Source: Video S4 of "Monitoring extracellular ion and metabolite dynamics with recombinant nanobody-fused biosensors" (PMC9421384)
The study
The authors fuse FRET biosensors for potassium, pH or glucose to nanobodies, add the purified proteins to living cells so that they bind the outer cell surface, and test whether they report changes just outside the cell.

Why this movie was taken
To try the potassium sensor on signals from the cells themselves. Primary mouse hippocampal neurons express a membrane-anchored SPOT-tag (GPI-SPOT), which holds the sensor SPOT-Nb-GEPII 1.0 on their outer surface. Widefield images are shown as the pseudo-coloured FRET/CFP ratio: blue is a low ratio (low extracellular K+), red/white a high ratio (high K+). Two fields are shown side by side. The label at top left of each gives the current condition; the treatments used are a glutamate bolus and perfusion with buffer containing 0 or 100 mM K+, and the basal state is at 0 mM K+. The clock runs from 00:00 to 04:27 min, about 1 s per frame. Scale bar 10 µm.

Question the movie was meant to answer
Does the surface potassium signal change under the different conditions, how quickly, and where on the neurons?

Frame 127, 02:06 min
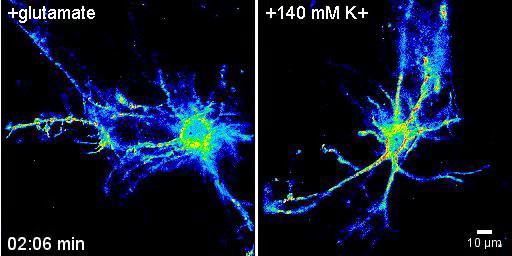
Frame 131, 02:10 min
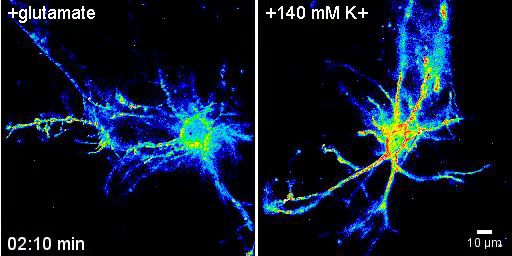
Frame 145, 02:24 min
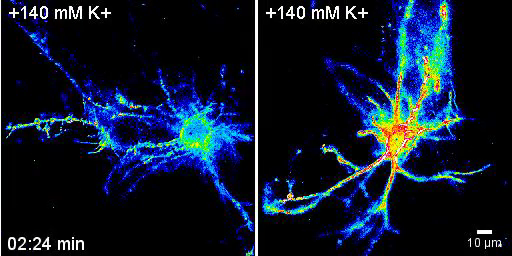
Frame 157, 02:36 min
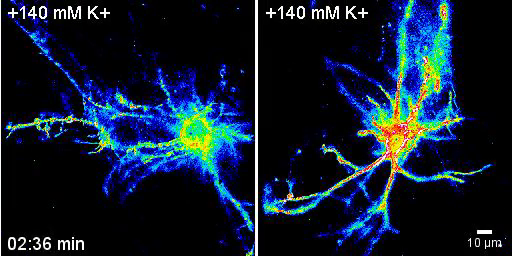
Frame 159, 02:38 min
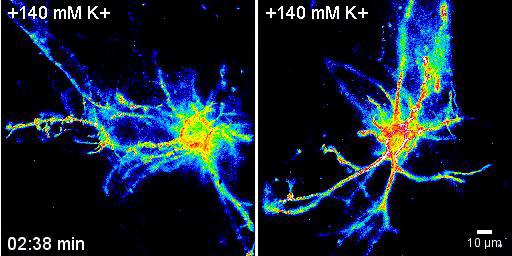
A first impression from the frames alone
K+ loading and unloading times are hard to reconcile with millimolar sensor affinity and simple bath exchange. In the frames, half of the high-K+ rise takes about 5 s in each neuron, while half of the fall takes about 23 s from its onset in both (right from about 03:13, left from about 03:28). Slower unloading is expected of a sensor near saturation, but the asymmetry here looks too small. With exponential exchange between 0 and 140 mM and half-saturation at 3.5 mM, the half-fall should take over a hundred times as long as the half-rise, not about five times. The same simple model fits the observed ratio only if half-saturation lies in the tens of mM. Gradual entry of the high-K+ front could mimic this. If affinity at the neuronal surface really is that low, the small glutamate signal would imply several mM K+ or more, sharpening the supply problem.

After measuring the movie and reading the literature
Potassium sensor fills fast, empties slowly
On both neurons filmed, the potassium sensor rose to half about four times faster than it fell to half; uneven bath exchange acting on a nearly full sensor is the likeliest reason, but without a record of the bath the movie cannot show how tightly the sensor binds.

No tracer dye or neuronal dose-response exists, so the cause below is inferred. One added test also went against the simplest form of my explanation.

When high-potassium buffer reaches the neurons the sensor brightens within seconds; on removal the signal lingers, then falls. In 2 of 2 neurons, 5% to half of the change takes 4.5 and 4.4 s up, and 17.1 and 19.9 s down. Across 6 of 6 traces the ranges are 3.4-5.8 s and 17-27 s. Decoding of bright HEK pixels matches the plotted plateaus within about 5 points. Timing is near-uniform within each field. The observation stands, and Fig. 3D and E already plot it without comment.

The reader's inference holds only under its assumption. If potassium enters and leaves as one shared exponential, K of 3.5 or 8.6 mM fits badly (rms 0.06-0.09). Freeing K gives about 100 mM or more, still missing the shoulder.

The fall is logistic in 4 of 4 traces, as expected of a saturated sensor while potassium decays with a 6-8 s time constant. With separate entry and washout times, K = 8.6 mM is the best of seven values in 4 of 4 traces, at rms 0.018-0.020. That is the value measured on HEK surfaces with the same sensor and anchor; the HER2 version gave 10.0 mM. Published unbinding, 0.75 per second, is too fast to set the fall.

Several results oppose this. The separate-time fit needs entry times of 55 s or more, at the allowed limit in 2 of 4 traces. Gradual-exchange models prefer 50-100 mM in 4 of 4 traces and, at 8.6 mM, imply a pulse shorter than labelled. HEK-measured exchange shapes, stretched in time and used identically for entry and removal, fit badly at 8.6 mM and better at 100 mM in 4 of 4, though nowhere well. Thus 8.6 mM requires entry and removal to differ at these neurons, for an unknown reason. Labels cannot decide: on the left 11-18% of the fall precedes the '0 mM' label.

I judge uneven exchange with near-published affinity about 70% likely, and weaker neuronal affinity about 15%. At 8.6 mM the glutamate rise means about 1.0-1.5 mM potassium; at 50 mM, 5.6-8.5 mM. The asymmetry is seen; affinity is untested. A dye trace and a neuronal dose-response would settle it.

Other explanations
Weaker affinity on the neuronal surface (tens of mM). For: every model sharing one exchange shape for entry and removal prefers 50 mM or more in 4 of 4 traces. Against: the one-exponential best fits still miss the shoulder (rms 0.027-0.036); the separate-time model prefers 8.6 mM in 4 of 4; HEK surfaces gave 8.6 mM and HER2-Nb-GEPII 10.0 mM. About 15%.

Cell or unstirred-layer K+ handling that slows approach and removal. For: it would make entry and removal differ, which the main explanation needs. Against: near-uniform timing over soma and processes. Untested. About 10%.

Sensor-limited unbinding. Against: published koff is 0.753 per s, half-time about 0.9 s, and the fall has a shoulder. The published constants are inconsistent, however: koff/kon is about 6.3 mM but in vitro EC50 is 0.42 mM. About 3%.

Display artefact. Against: Fig. 3D, a plotted ratio, has the same shape, and the HEK decoding check passes off the clip. Decoding error could still shift fitted K. About 2%.

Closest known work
Nearest: the source, PMC9421384 (opened). Same curve in Fig. 3D-E, affinity in Fig. 2C. New here is only the timing and model comparison; no new biology.

PMC8630794 (opened in passages; figures not seen): TAv-GEPII 1.0 on rat neurons, stopped flow, glutamate boluses, then transient 0 to 140 mM K+. Same sensor and near-identical test; calls HeLa responses fast and reversible.

PMC5681659 (opened in passages): GEPII 1.0 kon 0.119 per mM per s, koff 0.753 per s, EC50 0.42 mM in vitro at room temperature, less sensitive when warmer. Purified protein, no neuronal surface.

PMC11178854 (opened in passages): the variant lc-LysM GEPII 1.0, 27 mM in vitro and 60 mM in cells. A weaker in-cell affinity is known in the family, but for another variant, inside cells.

PMC12456824 and PMC6331434 (not opened): other K+ indicators.

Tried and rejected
My earlier point that HEK exchange brackets the observed ratio: withdrawn as support. Unscaled HEK shapes at K = 8.6 mM predict ratios of 2.7 and 19.6, but absolute times are off (11.8 s up and 32.3 s down, or 6.9 and 135 s), and stretched shapes fit badly. The shapes are sampled every 5 s; the 0.3-1 mM step gave an infinite ratio and the 3-10 mM step a negative one at K = 3.5 mM, both unusable.
Reading K from the asymmetry: rejected, since the preferred K changes from 8.6 to 50-100 mM or more with the exchange model.
Label timing: half-level dwell 71 s against 74 s labelled (left), 87 against 70 s (right); inconsistent.
Spatial front: none resolved.
Using 100 instead of 140 mM: little change.
First trace script failed; rerun as a check.

